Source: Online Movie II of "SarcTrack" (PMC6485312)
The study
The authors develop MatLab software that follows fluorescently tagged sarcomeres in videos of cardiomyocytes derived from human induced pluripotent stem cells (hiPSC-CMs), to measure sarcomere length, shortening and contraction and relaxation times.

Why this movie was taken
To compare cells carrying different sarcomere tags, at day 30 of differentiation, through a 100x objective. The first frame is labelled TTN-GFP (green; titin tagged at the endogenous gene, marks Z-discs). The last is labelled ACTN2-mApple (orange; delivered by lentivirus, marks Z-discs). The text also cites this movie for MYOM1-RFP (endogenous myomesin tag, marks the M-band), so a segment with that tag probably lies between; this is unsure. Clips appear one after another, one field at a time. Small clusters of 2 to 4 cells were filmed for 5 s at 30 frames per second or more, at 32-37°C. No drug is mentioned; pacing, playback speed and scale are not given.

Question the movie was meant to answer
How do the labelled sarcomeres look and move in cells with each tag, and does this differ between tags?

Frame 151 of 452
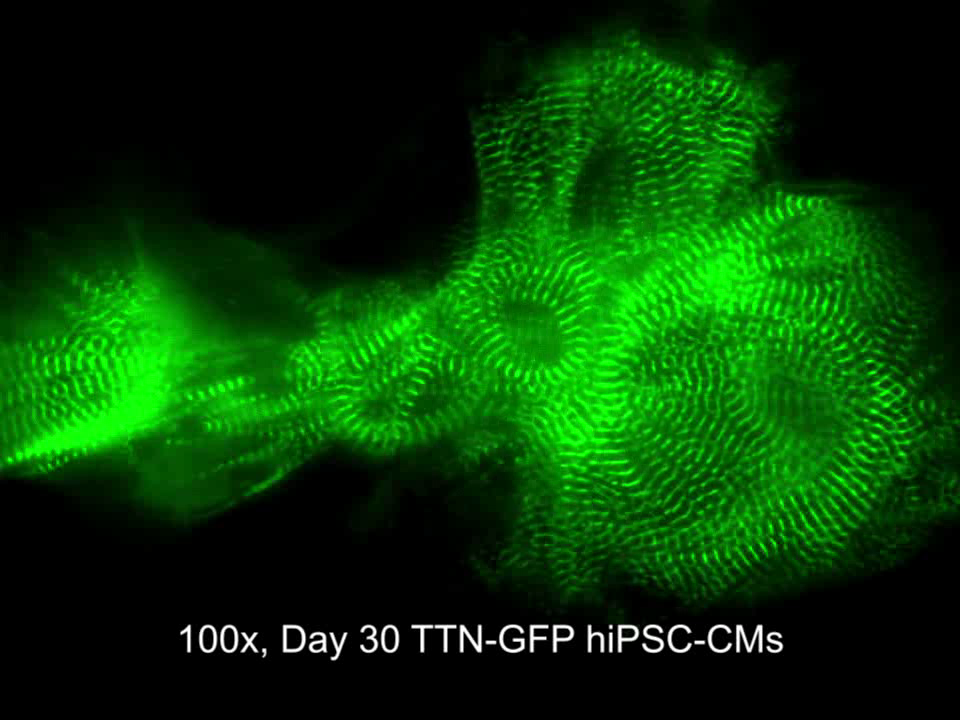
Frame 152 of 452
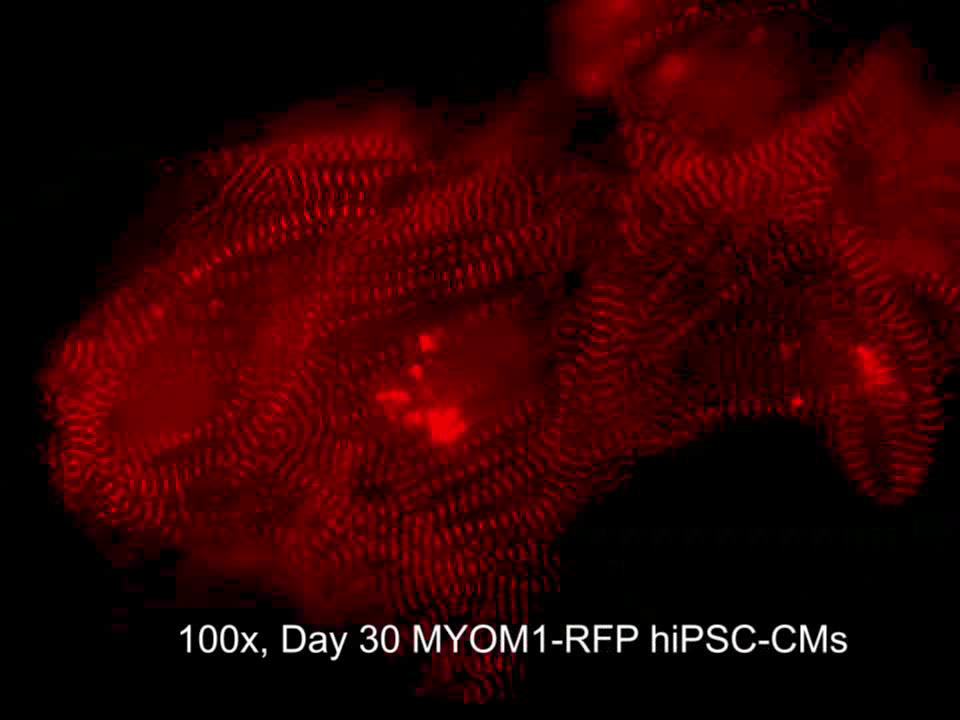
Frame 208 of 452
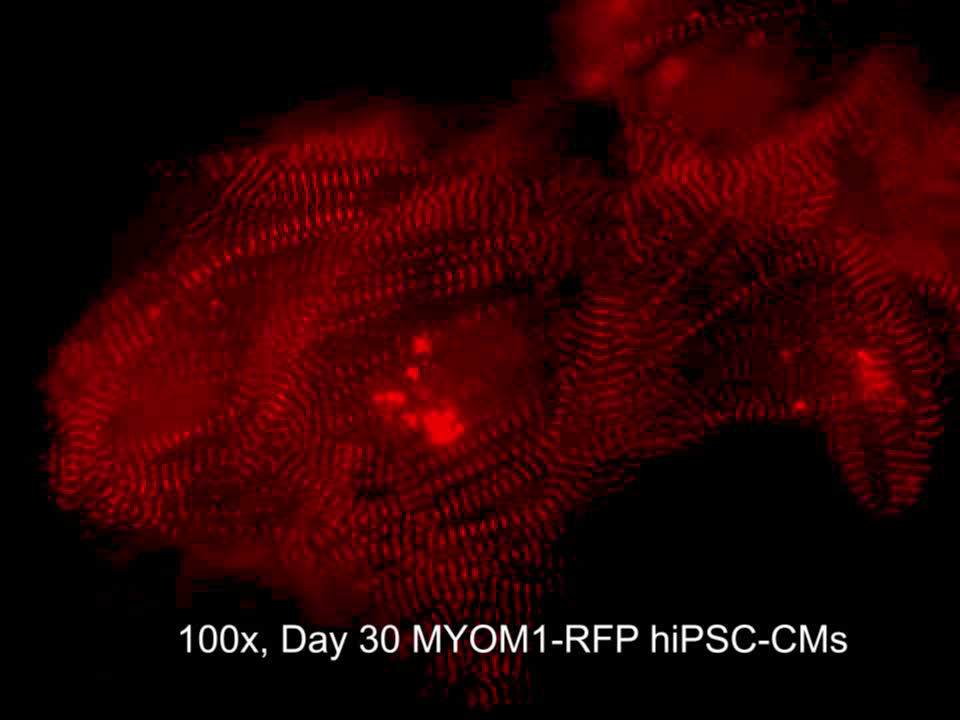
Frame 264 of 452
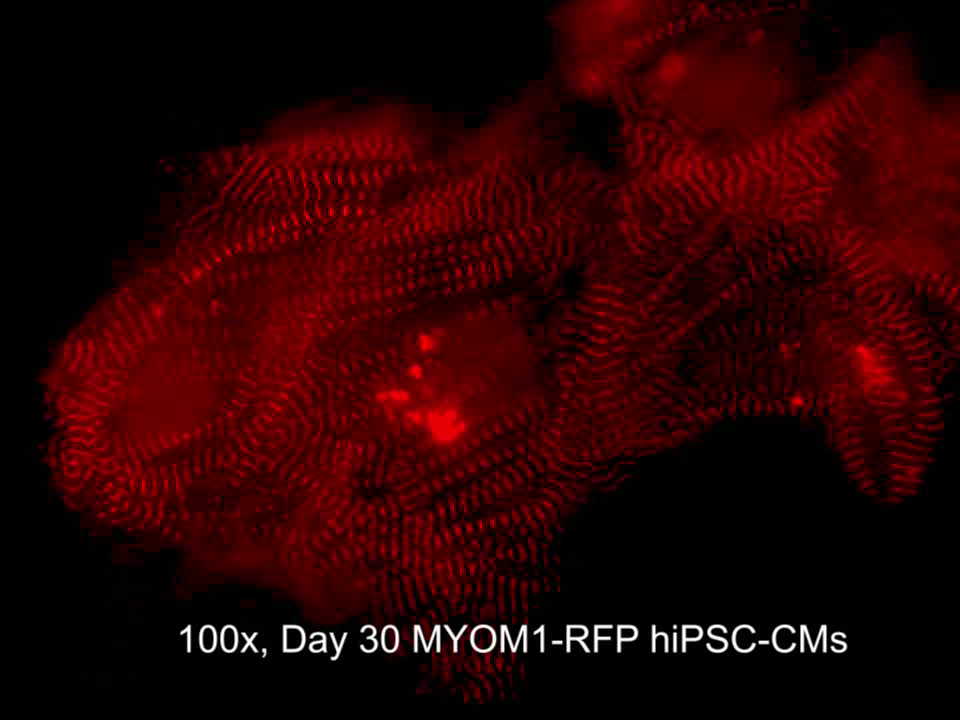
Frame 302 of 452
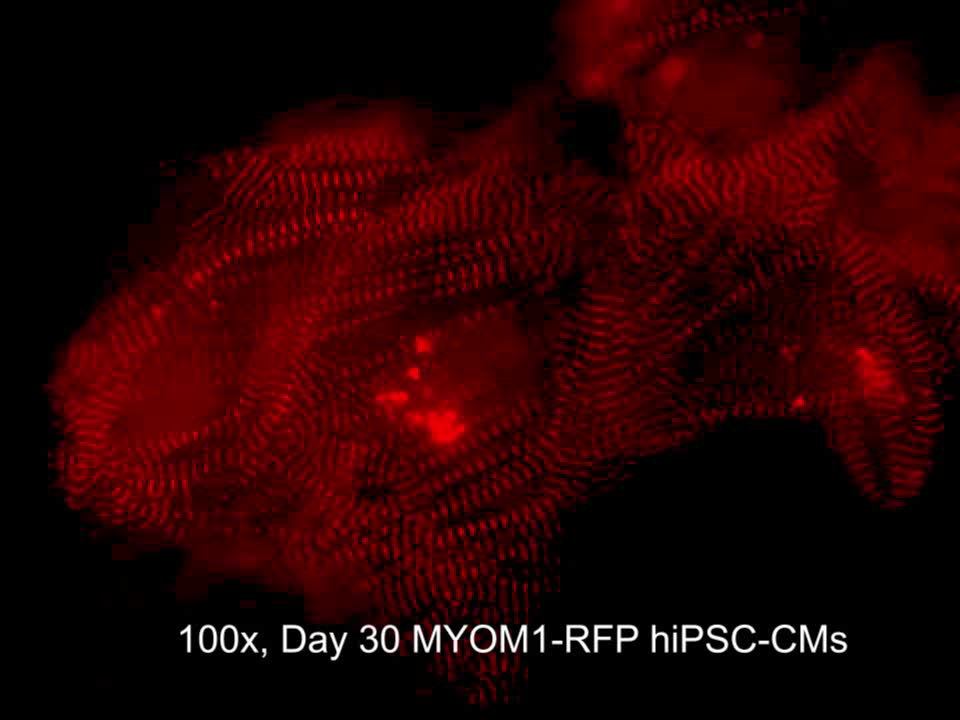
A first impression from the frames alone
Whorl of nearly closed, concentric M-bands: an apparent topological defect in the sarcomere lattice that survives beating. Seen: between the far-end oval and the central clumps the stripes curve into fingerprint-like, nearly closed loops, with forks nearby. The figure persists at rest and through contraction (for example 152, 208, 264, 302). Since M-bands lie across myofibrils, closed M-band rings imply myofibrils radiating from a point. Inference: this could be a myofibril aster around an adhesion or a vertical strut, or two stacked layers crossing. Sarcomeres at such a centre cannot all shorten along one axis, so the spot may be mechanically frustrated or stretched, and stripe trackers that assume locally straight sarcomeres may fail there. Compression and sharpening could exaggerate the connections between stripes.

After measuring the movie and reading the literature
Fingerprint-like sarcomere stripes in a heart cell
In one lab-grown human heart cell the sarcomere stripes curl into a small fingerprint-like pattern that persists through one beat, but the loops do not reliably close, similar curling can arise by chance in a disordered stripe field, and the spot shortens rather than stretches.

Count first: this is one whorl, in one cell, through one complete beat. Sarcomeres in unpatterned hiPSC-cardiomyocytes point in many directions, and the paper says so. The first reader saw M-bands curl like a fingerprint and proposed a topological defect, perhaps a myofibril aster that is mechanically frustrated and would defeat stripe trackers.

The tests that would settle an aster (z-sections, actin, adhesion label) cannot be run on this movie, and the one that can, closed winding, mostly came out against it.

The curl itself is in the pixels, near x=270, y=432. A search for concentric stripes picks it as the best site in the field in the resting, contracted and clip means, and it stays within about 10 px in 31 of 31 sampled frames, in a window placed round it. Most sarcomere axes 15-60 px out point towards it. Compression blocks make single stripe joins untrustworthy, but the arcs cross blocks and recur in separate averages.

A true ring would carry a winding of +1. The inner ring is +1/2 in 92% of frames and never +1; the ring at 27 px is +1 in 19% of frames, though it is +1 in the clip mean. The charge summed round the site is 0 or +1/2. The field holds dozens to hundreds of such defects, and random stripe fields give an equally good whorl in 6-14% of cases. The 6%, from the best-matched surrogate, is borderline: chance is allowed, not shown.

Stretching is not supported. Stripe spacing within 60 px falls by a median of 5.9% against 1.1% for the field and recovers; this is the 12th percentile of equal discs. Against this, a few small sectors appeared to lengthen, noisily, and the method's field value is far below the paper's 10.7% for this line, although its resting spacing agrees (1.92 v 1.90 um). The affine tracker failed its control. A double-wavelet detector modelled on SarcTrack worked at usual density with better fit, except perhaps in the inner 15 px; SarcTrack itself was not run.

None of four other movies, all TTN-GFP, scored as high; no second MYOM1 clip was available. The detector does find a strong ring of the opposite kind in the TTN clip (-0.73).

Chance convergence of myofibril patches in a disordered cell is the best account, about 65% likely; a small aster or crossed layers are not excluded. The source paper (Figures 1-3, Online Figures I, III, VII viewed) does not describe it, and the papers opened treat the same disorder without it in the passages read. Low interest.

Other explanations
1. True myofibril aster around an adhesion or vertical strut (about 15%). For: near-radial axes at 15-60 px; +1 winding at 27 px in the clip mean. Against: +1 in only 19% of frames there, never at 18 px; left-lower side broken; core not radial (0 of 3). No adhesion or actin label: untested.
2. Two overlapping layers of straight myofibrils (about 15%). For: projected image; some sectors have their spectral peak far from radial. Against: smooth bending of the right-hand arcs. Needs z-sections: untested.
3. Compression or sharpening artefact for the whole figure (about 5%). For: visible blocks. Against: fixed site, deforms and recovers with the beat. Single stripe joins are not trustworthy.
4. Mechanically stretched spot: came out against (1 of 1 beat). Force or frustration itself was not measured.
5. Stripe trackers fail there: came out against for my SarcTrack-like double wavelet (47 sarcomeres within 60 px, 0.99 of field density; median response 0.67 v 0.54). SarcTrack itself was not run, and the inner 15 px (3 detections) remains doubtful.

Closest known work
Nearest opened: PMC6485312 (source; passages): same cells, reports variable, nonlinear sarcomere orientation in general; no whorl. Left as new: only this one example of a curled M-band patch and its local shortening.
PMC8523047 Sarc-Graph (opened, passages): orientation order and deformation in beating hiPSC-CMs, synthetic out-of-plane and intersecting chains; no whorl in passages read.
PMC12520406 (opened, passages): scores disorganised hiPSC-CM structure; no whorl in passages read.
PMC13216349 (opened, passages): off-axis Z-discs and modelled shear in sheep myocytes; cites dislocated and helicoid Z-discs and branching; adult cells, smaller angles.
PMC9663467 (opened, passages): myomesin and costameres in hiPSC-CMs; no whorl in passages read.
PMC11925399 (abstract opening only, not opened): strain focusing at aster defects in Hydra, at tissue scale; stretching of that kind is not seen here.

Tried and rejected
Affine patch tracking: rejected; patches of different radius disagreed (6.7 px v about 2 px) and well-aligned patches showed no axial shortening (median -0.4%), so it failed its positive control, probably slipping a stripe period. Local Fourier spacing was used instead. Its rest value agrees with the paper (1.92 v 1.90 um) and it recovers after the beat, but its field median change (-1.1%) is far below the paper's 10.7% for MYOM1-RFP, so it may miss shortening; only comparison within the field is used. Small sector windows gave some lengthening (+7% at 60-90 deg, r=22; +23 to +40% where the peak was weak or off-radial), which goes against 'no stretch' but is noisy. First random null had a coarse stripe period (1 of 8 exceeded 0.68). First surrogate score was invalid from NaNs, fixed in a check. A check hit its time limit; a check covered the rest.

